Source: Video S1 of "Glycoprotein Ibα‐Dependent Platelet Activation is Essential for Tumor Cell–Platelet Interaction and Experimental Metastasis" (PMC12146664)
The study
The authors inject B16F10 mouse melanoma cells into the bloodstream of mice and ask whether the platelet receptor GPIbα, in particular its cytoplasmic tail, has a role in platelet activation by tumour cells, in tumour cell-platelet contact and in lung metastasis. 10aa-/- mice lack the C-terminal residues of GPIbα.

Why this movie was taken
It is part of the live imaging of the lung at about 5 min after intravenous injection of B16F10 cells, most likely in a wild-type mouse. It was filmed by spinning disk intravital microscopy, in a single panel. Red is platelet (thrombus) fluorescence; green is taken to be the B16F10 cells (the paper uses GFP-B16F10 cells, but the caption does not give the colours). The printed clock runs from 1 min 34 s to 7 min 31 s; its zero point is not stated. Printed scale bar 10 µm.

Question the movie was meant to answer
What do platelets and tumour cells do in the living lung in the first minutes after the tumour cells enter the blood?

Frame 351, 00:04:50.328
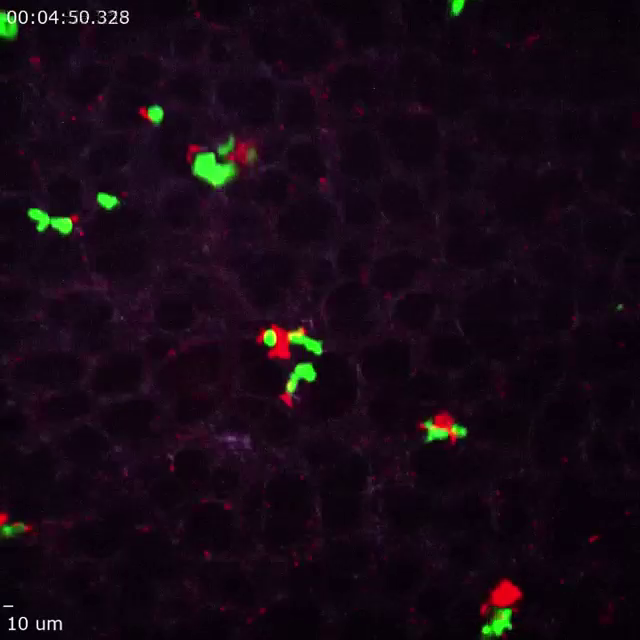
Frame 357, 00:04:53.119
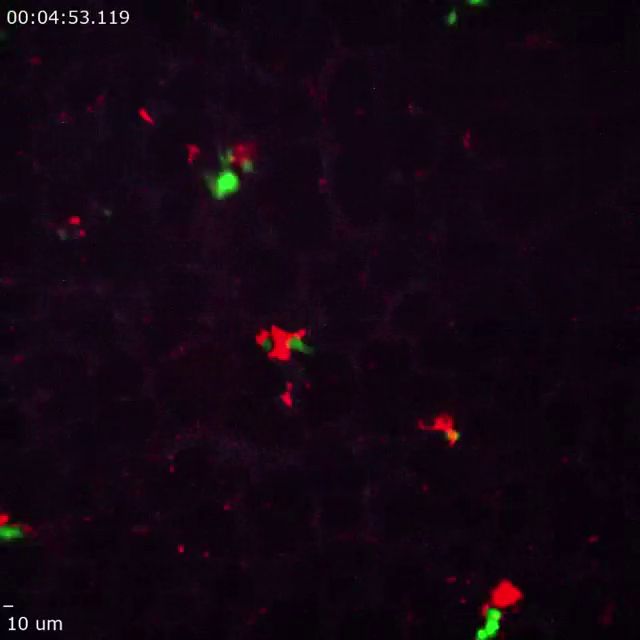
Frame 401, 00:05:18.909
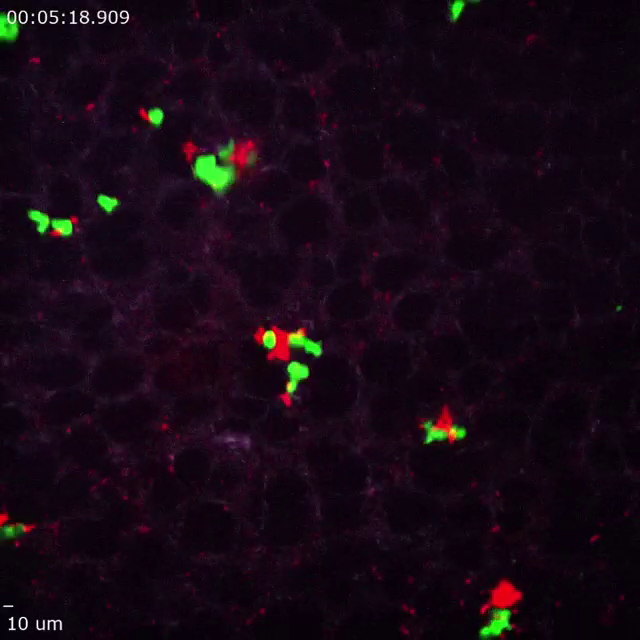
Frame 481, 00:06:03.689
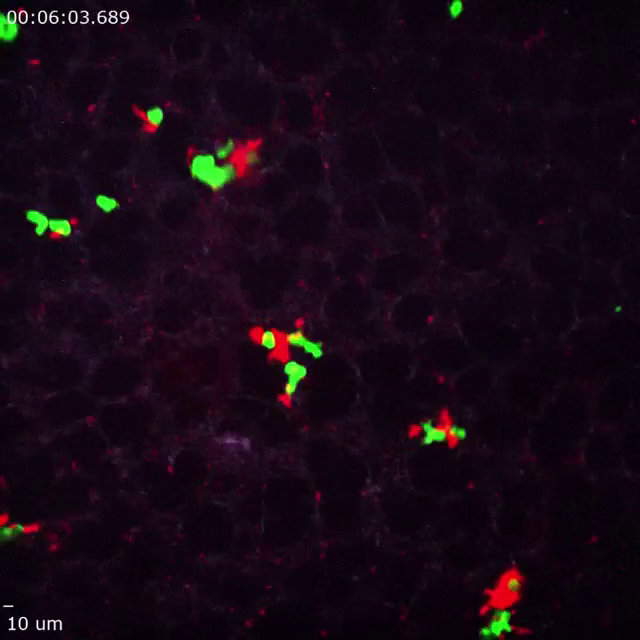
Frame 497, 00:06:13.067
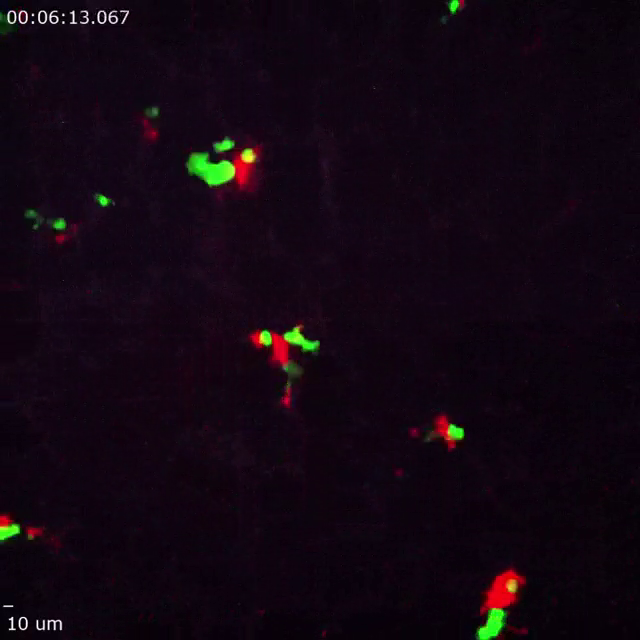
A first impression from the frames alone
A mixed embolus of platelets and tumour material lands while a distant site gains a platelet clump. The thrombus enlarges suddenly between 5:39.2 and 5:40.6 and holds a tumour body about 12 µm across by 5:41.9. In the same interval a platelet clump joins the small upper-left cell. The speed favours delivery over local growth. The coincidence suggests a shower from an upstream source, such as a thrombus breaking up in a feeding artery. Tumour material carried within a platelet aggregate is a different route to contact from platelets coating a cell already lodged.

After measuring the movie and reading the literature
Platelets and tumour material suddenly join a clot
In a living mouse lung, one growing clot gained a mass of platelets and a 12 µm piece of fluorescent tumour material within about three seconds, most likely because a passing or sliding clump lodged there, while a small platelet gain at a distant cell at the same moment is no more than chance would give.

Minutes after melanoma cells enter the blood, platelets gather on cells stuck in lung vessels. Is the contact always built on the spot, or can a clump arrive?

The limits come first. This is one event: 1 of 10 sizeable platelet steps in the film brought a tumour body. Nothing is seen in flight, no source is visible, and the test for a shower came out against it.

At the lower edge, a thrombus that had been flat or slowly shrinking for over two minutes gains about half its area again between two consecutive time points, 5:39.2 and 5:40.6. By 5:41.9 a green body 12-13 µm across sits in the new part. The step is the largest in the film, 6.6 times the usual frame-to-frame spread.

Breathing moves the focus, so that was the main worry. At the same depth, green at that spot is at background in frame 441 and at least 133 in twelve later frames; it is also absent from 70 earlier sampled frames across depths. The body was not waiting out of focus. Red in frame 441 has a notch where the body is next seen, which fits one mass, but red is seen one time point before green, and a body settling into a platelet pocket is not excluded.

I put sudden delivery at about 80%, and arrival as a single clump at about 65%. A mass sliding in from nearby counts as delivery. In the second early film, s004, two thrombi with a green spot shift within seconds, so such masses can move; but no landing of this kind was found in any of the five other films opened.

The shower claim is not supported. The upper-left gain is real and nearly simultaneous, though with weak precursors. A coincidence this close has a 6-18% chance, and a shift test gives p 0.29, or 0.86 with smaller steps. In s004 distant gains do cluster (p 0.013), which shared focus shifts could explain.

A correction matters: the paper's Fig 2G labels this field 10aa-/- and s004 WT. The film is probably Video S2. One event cannot say how genotype bears on it.

The passages I read do not mention landing or embolism, though the Fig 2G still appears to show the body after arrival, and s004 has a white box round a mobile thrombus. Lodging of circulating platelet-melanoma aggregates is already reported in PMC5333841. What is left is one live case with both partners visible. Re-lodging of broken thrombi remains possible and untested.

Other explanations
1. Out-of-focus body already present: about 3%; against it, matched depth and 70 earlier sampled frames.
2. Very fast local platelet growth plus a separately arriving tumour fragment: about 10%; needs 300 px of platelets in 1.4 s.
3. A mass just outside the focal plane or upstream in the same vessel slides in: about 25%, a sub-case of delivery. s004 shows such sliding at 2 sites. The source would then be local.
4. Platelets delivered first, tumour body arriving separately just after: about 15%, also a sub-case of delivery; fits red being seen one time point earlier.
5. Shower from an upstream artery hitting both sites: about 12%. Against: 6 other-site steps >=30 px in 294 usable sampled frames give a 6% chance of one within +-1 sampled frame (2% same frame); 19 steps >=15 px give 18% (6%). Circular shift: 1 coincident pair, 0.33 expected, p=0.29; at >=15 px, 1 seen, 1.9 expected, p=0.86. The test was prompted by a noticed coincidence, so 6% is generous. For: s004 gives 4 pairs against 0.86 expected, p=0.013, but shared focus shifts may cause this, uncorrected.
6. Splice or encoding fault: about 1%; clock continuous, change local and lasting.

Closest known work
PMC5333841 (opened in passages), the nearest. Circulating platelet-melanoma aggregates form in vivo and are retained in lung vessels; B16-D5 cells reach the WT lung rarely as single cells but mostly as multicellular aggregates caught in larger vessels; this depends on platelet GPIIb. Same: mixed platelet-melanoma aggregates lodging in lung, with lung intravital imaging. Differs: there the live lung film labels tumour cells, platelets being shown by flow cytometry and fixed tissue. Left as new: one live case with both partners visible, joining an existing thrombus minutes after injection.

PMC12146664, the source (opened in passages): platelet growth on tumour cells; no delivery described in what I read.

PMC5214375 (abstract only): review naming platelet-tumour aggregates and platelet-aided arrest.

Recalled only, not found by search: a Headley et al. study of tumour fragments shed in lung vessels, which could explain a 12 µm body; a lead, not a test.

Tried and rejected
Focus artefact: rejected by matched-depth intensity and all-depth maximum projection. Splice: rejected. Coincident shower in this movie: not supported at two size thresholds; the opposite sign in s004 (p 0.013) is reported but may be focus. Fixed-threshold red counts with a strict colour ratio missed the upper-left gain, so a site-specific measure was used. The step detector finds the known early thrombus start (frames 29-37) and the main event, so it can detect; its null in four other films is weak because they have only 98-217 frames and probably show 6 h. Its first multi-movie run gave no output and was repeated. Green events at three sites at frames 193-201 coincide without a red step; they include bodies shifting in place and a new spot, were not tested, and could favour either a shared flow pulse or chance. Not run: a test of channel exposure order, and a search for a matching loss elsewhere in the field.

